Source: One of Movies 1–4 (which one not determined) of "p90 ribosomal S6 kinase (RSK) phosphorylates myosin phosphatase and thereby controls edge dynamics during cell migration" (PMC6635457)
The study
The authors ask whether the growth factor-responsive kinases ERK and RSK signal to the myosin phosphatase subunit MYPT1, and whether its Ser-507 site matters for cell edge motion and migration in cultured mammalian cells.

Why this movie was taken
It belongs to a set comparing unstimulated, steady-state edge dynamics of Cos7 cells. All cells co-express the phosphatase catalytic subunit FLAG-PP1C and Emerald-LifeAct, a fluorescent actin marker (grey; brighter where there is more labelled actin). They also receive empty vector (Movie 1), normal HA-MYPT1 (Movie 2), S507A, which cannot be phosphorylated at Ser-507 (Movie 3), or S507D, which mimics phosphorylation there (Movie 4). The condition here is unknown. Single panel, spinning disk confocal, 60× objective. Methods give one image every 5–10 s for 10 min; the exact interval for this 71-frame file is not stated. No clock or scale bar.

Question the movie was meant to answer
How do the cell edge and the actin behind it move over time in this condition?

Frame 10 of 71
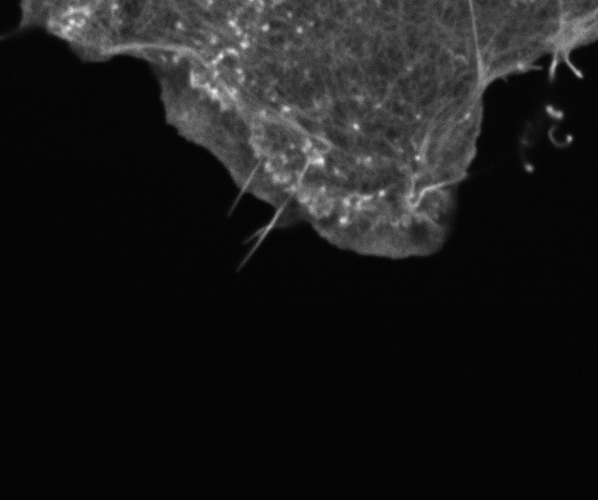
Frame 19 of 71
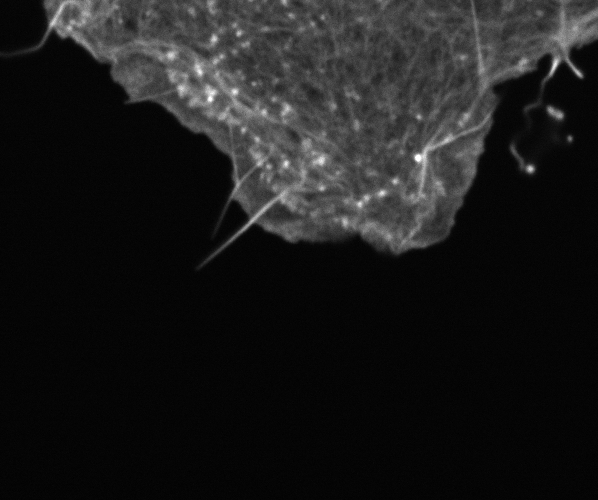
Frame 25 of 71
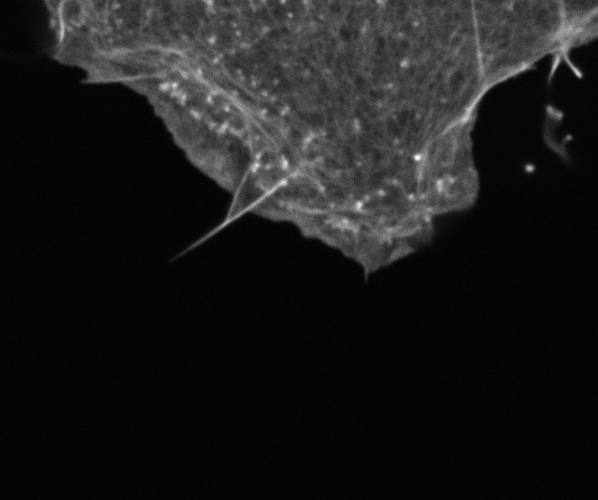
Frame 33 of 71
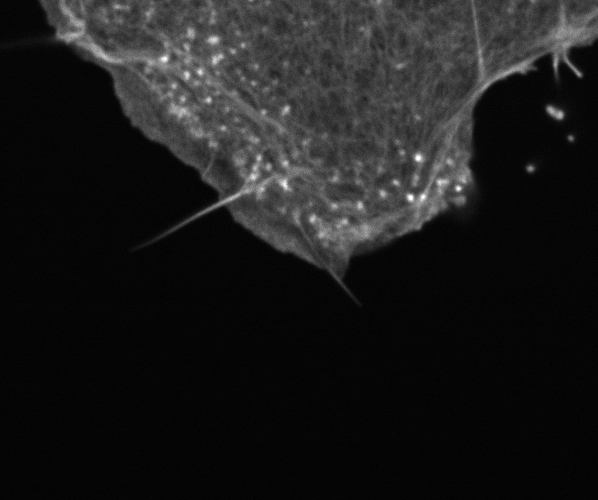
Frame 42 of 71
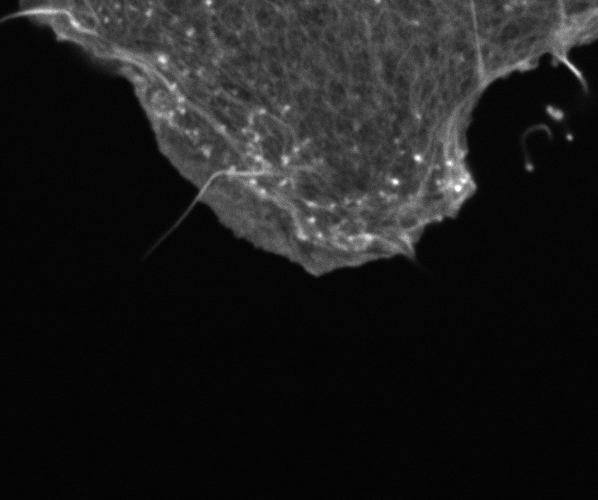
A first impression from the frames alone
The long filopodium sweeps for about 25 frames, then its tip parks for the rest of the movie as its shaft kinks. From about frame 5 to 31 the tip travels steadily along the outside of the lateral margin while the root shifts much less, so the shaft swings and lengthens. Around frames 31-35, as zippering with its neighbour ends, the tip stops and then wanders only slightly through frame 71. The inward-moving kink appears just after this stop. The notes explain the kink by rearward flow alone. The timing suggests a second requirement: the tip becomes held, or its growth balances flow, so inward pull and sideways motion bend the root instead of carrying the whole filopodium. Tip adhesion is inferred.

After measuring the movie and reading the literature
Filopodium stops sweeping as its shaft kinks
In one cell, one long finger-like filopodium swings along the edge, swings briefly back and stops drifting sideways just as its shaft bends, after which its tip still slides in and out; nothing measured shows that the tip is held.

What cannot be tested comes first. The movie has one actin label, one plane and no perturbation, so whether the tip is attached is unknown. Two tests that could be run came out against simple causes.

The question is whether a long filopodium at the lower-left margin sweeps, becomes held at its tip, and then kinks. The full sequence of sweep, stop and kink was seen in 1 of 6 tracked filopodia, in one cell; none of four in the other testable movie showed it.

The sweep is real. From frame 5 to 34 the tip travels 138 px along the margin while the shaft turns by about 45° and lengthens from 30 to about 105 px. It is uneven, and the tip had already been parked in frames 1-4 before it swept.

The end of sideways drift is also real: in 12-frame windows the lateral range falls from 20-52 px before frame 33 to under 10 px from frame 37. But 'parked' is too simple. The tip first swings back 15 px, then retracts about 22 px and re-extends about 29 px along nearly one line. Only in frames 60-71 is it nearly still.

The proposed order is not supported. The shaft bend is 2° at frame 35, 22° at frame 36 and 50° at frame 39, opening during the backswing; the tip becomes slow only after frame 39. Stop and kink are simultaneous within one to three frames, so timing cannot show that a held tip causes the kink.

Published work says oblique filopodia drift and perpendicular ones do not (PMC2910478). Three windows during the sweep fit, but over all 11 windows tilt predicts the direction of tip drift in only 5. Sideways steadiness is not proof of holding either: a filopodium in other1 grew 52 px with the same lateral scatter, and a shaft at that place later swept 78 px, bending at the edge as it moved. A held tip is therefore not required for a bend. A second filopodium in this cell does have a parked tip and bent root while the lamellipodium spreads along it, resembling adherent filopodia in PMC4167701, but adhesion there is inferred.

The best reading is ordinary: a laterally moving filopodium became laterally stationary as the margin and its root reshaped. The cause is untested.

The source paper, including Figs 6, 8, S6 and S7, plots edge and cell motion and does not report this. What is left as new is one tracked example of known behaviours.

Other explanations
1) Tip held first, flow then bends the root (first reader). For: return to nearly the same place; the lower-right tip is parked with a bent root, 1 of 1 such comparison in this cell. Against: kink opens during a 15 px backswing, then 22 px retraction; 0 of 4 other1 filopodia show the sequence. 0.1 as a rigid hold from f35.
2) Loose or sliding contact along the distal shaft, or a hold acquired late (f60-71). For: 34 px along, 10.5 px across. Against: same anisotropy in a freely growing filopodium; tip jitter barely falls (2.7 to 2.2 px). 0.15.
3) Growth balances rearward flow with no contact. For: axial retraction and regrowth. Against: does not by itself explain the backswing or kink; flow match not shown. 0.15.
4) Tilt-driven drift that ends when the shaft becomes perpendicular. For: tip drift 2.3, 4.2, 5.5 px/frame at tilts -12, -24, -31°, and about 0.3 px/frame in f36-45 near zero tilt. Against: in f5-9 tilt is +15 to +27, the opposite sign, yet the tip sweeps the same way; tilt returns to -13 to -28 in f46-54 and f62-66 without drift; sign 5 of 11. 0.05 as the sole cause.
5) Shaft twist or buckling: untestable without z. 0.05.
Artefact of drift or splicing: rejected; out-of-plane tip motion is not excluded.

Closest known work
Nearest: PMC2910478 (opened). Perpendicular filopodia are stationary relative to the lamellipodium, oblique ones move laterally; focal complexes may anchor filopodia; talin, paxillin and vinculin on stationary but not lateral ones. Same: both modes and the anchoring idea. Differs: B16F1 cells; the passages read show no single tracked conversion with a simultaneous kink, and the oblique-drift rule is not supported over my 11 windows. Left as new: only this one tracked example.
PMC7296148 (opened): drift from retrograde flow, tip polymerisation and angle; bundles collide, fuse, sometimes pause, buckle and resume at a new angle. Same: sweep, merger, pause, bend. Differs: about 1 µm bundles in disk-shaped fibroblasts.
PMC4167701 (opened): tip and shaft integrin adhesions, lamellipodium advancing along the shaft; non-adherent distal parts bend or move laterally. Differs: adhesion was imaged there.
PMC5651867 (opened): bends with vinculin and integrin, made by a second extension.
PMC6689027 (opened): tip-attached filopodia under pull.
PMC8960877 (opened): tip sweeping, bending and buckling from shaft twist.

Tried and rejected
Tilt as the cause: sign right in 5 of 11 windows, rho 0.36, p 0.27; the per-frame rho of 0.48 for edge-point drift uses autocorrelated frames, and f19-45 gave 0.36, p 0.06. Lateral steadiness as evidence of holding: matched by other1 C. My earlier by-eye reading that other1 A was a still tip before bending: its tip advanced throughout. Tip jitter 2.7 before and 2.2 px after: no evidence of anchoring. Patch flow under about 1 px/frame does not match the kink. Largest-bend localisation was noisy before f35 and after f43. Debris fiducial unusable. A second tracker on the lower-right tip gave wider scatter (10.2 by 9.2 px, 15 of 17 frames; shaft angle unstable as membrane spread along it). Sliding 12-frame windows do show lateral range falling from 20-52 px before f33 to 2.6-9.5 px from f37. The movie's condition was not assigned.

